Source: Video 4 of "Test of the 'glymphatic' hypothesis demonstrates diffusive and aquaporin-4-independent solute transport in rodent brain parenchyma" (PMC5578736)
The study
The authors re-examine how solutes move through the extracellular space of rodent brain, by diffusion or by convective flow, using fluorescent tracers injected into the brain or cerebrospinal fluid.

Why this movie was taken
It is one of a series of photobleaching recordings made before and at different times after sudden cardiorespiratory arrest, which stops arterial and respiratory pulsations; this one is at 4 min after arrest. A mouse under ketamine/xylazine (genotype not stated for this experiment) had 150 kDa FITC-dextran injected into the cortex and was imaged by 2-photon microscopy through a cranial window. Arrest was induced by intravenous succinylcholine followed by air. Grey level is dextran fluorescence (brighter means more unbleached dextran). A circular spot about 10 µm across is bleached by the laser; an arrow marks it. Single panel; the methods give a field of 100 × 100 µm, 60–80 µm below the cortical surface, with no scale bar in the frames. Frame interval not stated; no clock is printed.

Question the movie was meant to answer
How does fluorescence in the bleached spot behave over time after bleaching, at this time after cardiorespiratory arrest?

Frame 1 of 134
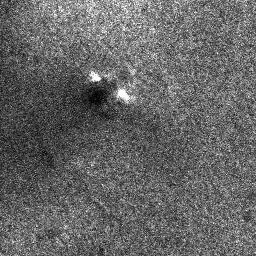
The system is the extracellular space of mouse cortex, the fluid-filled and matrix-filled clefts, tens of nanometres wide, that separate neurons, glia and vessels. In healthy cortex this space takes up about a fifth of the tissue, and solutes wander through it along tortuous paths. Here 150 kDa FITC-dextran, too large to cross intact membranes readily, labels that fluid. Bleaching a 10 µm spot will test how fast unbleached dextran moves in from the surroundings, now that arterial and respiratory pulsations have stopped.

At 4 min after arrest, other work predicts that ion pumps have failed and cells have depolarised and taken up water. In another mouse study the space fell from 0.20 to about 0.10 of cortical volume by 30 min after cardiac arrest (PMC3702576). A single frame cannot show this. The dextran still fills the neuropil as a grainy, continuous haze, because the clefts lie below optical resolution and much of the grain is detector noise. A dark patch excludes tracer and is probably a small penetrating vessel, since in earlier recordings of this series a crescent of tracer wraps a similar patch; a soma is less likely. The two intense bodies beside it may be tracer caught along the vessel wall, or cells that took up dextran. With no arrow and no new hole, this looks like the pre-bleach baseline.

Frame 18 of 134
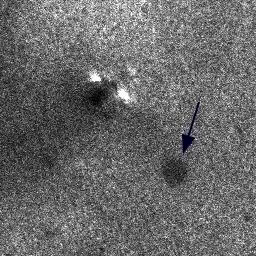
The bleach has now created a gradient of fluorescent dextran in the extracellular space. The laser destroyed fluorescence in a roughly 10 µm disc of neuropil between frames 12 and 15, but presumably left the dextran molecules in place. Refilling therefore requires bleached and intact dextran to trade places through the clefts, by thermal wandering, bulk flow or both. Before the bleach the haze held steady, which supports the earlier baseline reading.

From frame 15 to 18 the spot stays dark and round, with little visible refilling and no clear shift or smear to one side. So no strong directed flow shows yet, though this stretch is too short and noisy to exclude a slow one. Swollen cells and narrowed clefts would probably slow so large a dextran. The spot is dimmed rather than black, probably from incomplete bleaching, out-of-focus signal or some exchange before the first image. The bright bodies and the tracer-free patch hold position, so tissue movement is not confusing the reading.

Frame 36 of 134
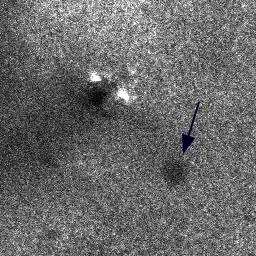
Intact dextran is replacing the bleached dextran only slowly, and the spot is still plainly darker than the surrounding neuropil at frame 36. Its rim looks a little softer than at frame 18 and the contrast perhaps slightly lower, though both changes are close to the noise. Softening from the rim is what random exchange would produce, because molecules at the edge have the shortest path through the clefts and the centre fills last.

The spot stays centred in the same place, with no tail or one-sided filling. This longer stretch therefore strengthens the case against a fast directed flow, but a drift much slower than the exchange could still be hidden. Narrowed, tortuous clefts probably hold back such a large dextran, and some may be trapped in dead-end pockets between swollen cells. Without a frame interval or the pre-arrest recording, this movie alone cannot show that arrest slowed it.

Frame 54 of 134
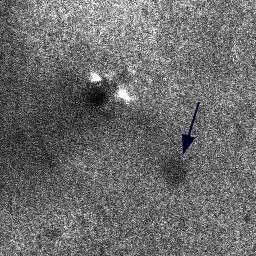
The clefts are still refilling, but very slowly: the bleached spot remains a dark disc against the surrounding neuropil. Its core has crept from about 61% to 63% of the surrounding brightness since frame 36, a gain that shows only when several images are averaged. Roughly a sixth of the fluorescence lost at the bleach has now returned. The rim has not measurably softened further over this stretch, so the outward spread of bleached molecules that diffusion should produce is not yet resolved.

Two explanations fit this slow pace. All of the dextran may be moving, but slowly, because it is large relative to narrowed clefts and must take winding routes. Alternatively, part of it may be held in dead-end pockets, bound to matrix or taken up by cells, leaving a fraction that exchanges little. A continued slow rise would favour the first, a dark plateau the second.

The deficit stays centred in place without a trailing edge, so there is still no sign of bulk flow carrying it away. The tracer-free patch and bright bodies also stay put, and no further swelling of the tissue is resolved here.

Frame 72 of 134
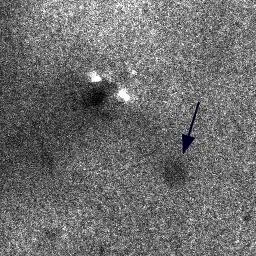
Intact dextran keeps trickling into the bleached neuropil. The spot is still a dark disc at frame 72, but its core has risen to about 65% of the surrounding brightness, from 63% around frame 54. That step is no larger than the flicker between single images, yet it continues the same slow climb, and about a fifth of the lost fluorescence has now been replaced.

A climb that has not stalled favours slow movement of the dextran over a deficit frozen by fully immobile molecules. It cannot say how much of the tracer might still be confined in narrowed or dead-end clefts, bound to matrix or taken up by cells, because the refill is far from any plateau. The disc looks about as wide as before, with perhaps a slightly softer rim.

The deficit has not grown a tail and has moved no more than the tissue around it, so the fluid shows no resolvable net flow through this patch. The tracer-free patch and bright bodies keep their positions, so tissue movement is not masking a shift.

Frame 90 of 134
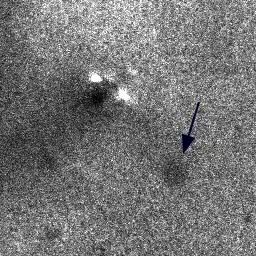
Intact dextran continues to replace bleached dextran, and over this stretch the gain is clear: the core of the spot rises from about 65% to 70% of the surrounding brightness. Nearly a third of the lost fluorescence has returned by frame 90. The disc is also becoming slightly broader as it becomes shallower, which suggests that bleached molecules are wandering outward as intact ones wander in.

The surrounding haze has brightened by several per cent in the same stretch, across the whole field and in the tracer-poor patch alike. A proportional change everywhere probably comes from imaging conditions, and it means that only the spot's brightness relative to its surroundings reports exchange. It also argues against bleaching by the imaging laser hiding a real refill.

In healthy cortex, large dextrans would be expected to cross the spot's 5 µm radius in seconds, but without a frame interval this pace cannot be put in seconds. Steady refilling weakens the case for wholly immobile dextran, though a partly held fraction remains possible. The disc has no tail, so there is no sign of net flow.

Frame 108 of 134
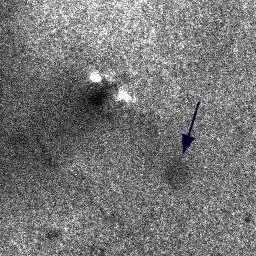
The extracellular dextran is still exchanging slowly. The core of the bleached spot averages about 72% of the surrounding brightness around frame 108, against about 70% near frame 90, so a little over a third of the lost fluorescence is back. The disc has grown broader at half depth, to roughly 9.5 µm from about 8.5 µm, as it becomes shallower. That pairing is what random exchange predicts: bleached molecules spread outward while intact ones replace them.

The spot's centre is displaced by well under its own radius, and the tissue around it has slid the same way by a similar amount, so slow tissue drift explains this better than fluid carrying the bleached dextran along.

The remaining deficit could reflect slow diffusion through narrowed clefts, a held fraction of dextran, or both. A further possibility is that the bleaching pulse itself damaged the neuropil locally, swelling cells or crosslinking dextran to matrix, which would leave a lasting deficit regardless of arrest. Comparison with spots bleached before arrest would test that effect against cleft narrowing.

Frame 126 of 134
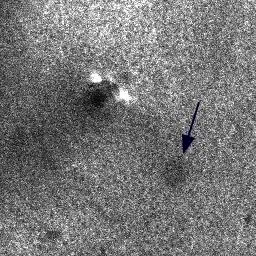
The extracellular dextran goes on exchanging, but the bleached deficit survives at frame 126, close to the end of the recording. The core stands at about 74% of the surrounding brightness, up only slightly since frame 108, so about 40% of the lost fluorescence has returned. Refilling may be decelerating, as expected when the gradient flattens, although the small steps here are close to the noise.

Freely diffusing dextran makes a deficit both shallower and broader. The spot now fits that pattern: its rim is visibly diffuse, and its width at half depth is about 9.6 µm, against 7.8 µm just after the bleach. Most of the lost depth is accounted for by bleached molecules spreading sideways within the plane, which speaks for slow diffusion rather than a fixed, damaged or wholly trapped patch. A held fraction could still exist, because no plateau has been reached.

The spot has grown no tail, and its small displacement follows the slow drift of the surrounding tissue, so no net flow is resolved. The tracer-free patch and bright bodies remain essentially in place apart from that drift.

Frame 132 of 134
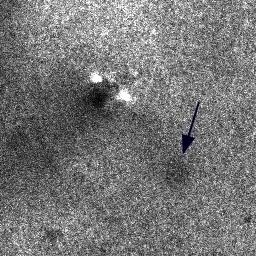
The extracellular dextran shows no resolvable further exchange over these last few frames, which is expected because so short a stretch would yield a gain smaller than the flicker between images. The bleached deficit is still present at frame 132 as a faint disc with a soft rim, its core about a quarter dimmer than the surroundings. Recovery therefore remains incomplete almost at the end of the recording.

The soft rim persists from frame 126 and still fits slow diffusive mixing. Whether the rest would eventually refill, or some dextran is held in the clefts, cannot be told from an unfinished recovery. Cell swelling and narrowed clefts after arrest would probably slow so large a tracer, but tying the slowness to arrest requires recovery curves from before it.

The deficit has grown no tail, and the tracer-free patch and bright bodies hold position, so no net flow is resolved; a slow one remains possible.

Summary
Solutes in cortex move through narrow, tortuous extracellular clefts between cells. Here 150 kDa FITC-dextran labels that fluid 4 min after arrest. No clock is given, so times are frame numbers; each image is held for three frames.

The bleach, between frames 12 and 15, cut fluorescence in a roughly 10 µm disc to about 56% of its surroundings. Refilling requires intact dextran to replace bleached dextran through the clefts. The core then climbed slowly and without stalling, to about 61% at frame 36, 65% at frame 72, 72% at frame 108 and 74% at the end. Over the same period the deficit broadened at half depth from about 7.8 to 9.6 µm (taking the field as 100 µm) and its rim softened. Most of the lost depth is explained by bleached molecules spreading sideways, which points to slow diffusion. No tail formed, and the spot's small displacement matches a tissue drift of about half a micrometre, so no net flow was resolved.

Other work shows that cells swell and the extracellular space roughly halves after cardiac arrest (PMC3702576), which probably hinders so large a tracer. This movie does not show swelling directly. The whole field brightened by about 15%, but so did the pre-arrest recording, so this is probably an imaging effect.

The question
After bleaching, the spot recovers gradually and incompletely, regaining only about 40% of the lost fluorescence by the end. In the companion recordings, before arrest and immediately after it, the spot regained about half its loss by around frame 36 and almost 90% by the end. The 3 min recording had also regained about half by then, before its own mid-movie change. If the frame interval is the same, exchange at 4 min is much slower, whereas loss of pulsation alone had little effect. The spot here is also darker in its first image (56% against about 70%), as expected if less dextran exchanges during the bleach.

The movie answers the question for direction, shape and extent. The missing frame interval prevents a rate in seconds, the recovery has no plateau, and these are single recordings.

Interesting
1. The two intense bodies beside the tracer-free patch may be remains of a tracer collar around a penetrating vessel. In the recordings immediately and 3 min after arrest, a bright crescent wraps a similar dark patch; late in the 3 min recording, as the haze nearly doubles in brightness, it becomes two compact bodies like those seen here. Spreading depolarisation closes spaces around penetrating arterioles in other studies (discussed in PMC6594042). Perivascular macrophages, which take up dextran avidly (PMC12713129, a preprint), remain an alternative. Confidence is moderate for the vessel and low for the mechanism. A vessel dye with CD206 staining would test this.

2. The deficit became shallower and broader together, so at least much of the dextran is mobile but slow. Whether a further fraction is bound or confined is unknown, because recovery had not finished. Confidence is moderate. Longer recordings, varied spot size and re-bleaching the same spot would separate slow diffusion from trapping.

3. Two small tracer-poor spots, away from the bleach, are present from the start and become more distinct: one falls from about 71% to 58% of its surroundings, the other from 93% to about 86%. They may be cell bodies, processes or capillary segments. Slow focus drift is likely, since the tissue also slides sideways, but cell swelling is possible. Confidence is low. Z-stacks with a cell-filling label and a vessel dye, before and after arrest, would distinguish these.

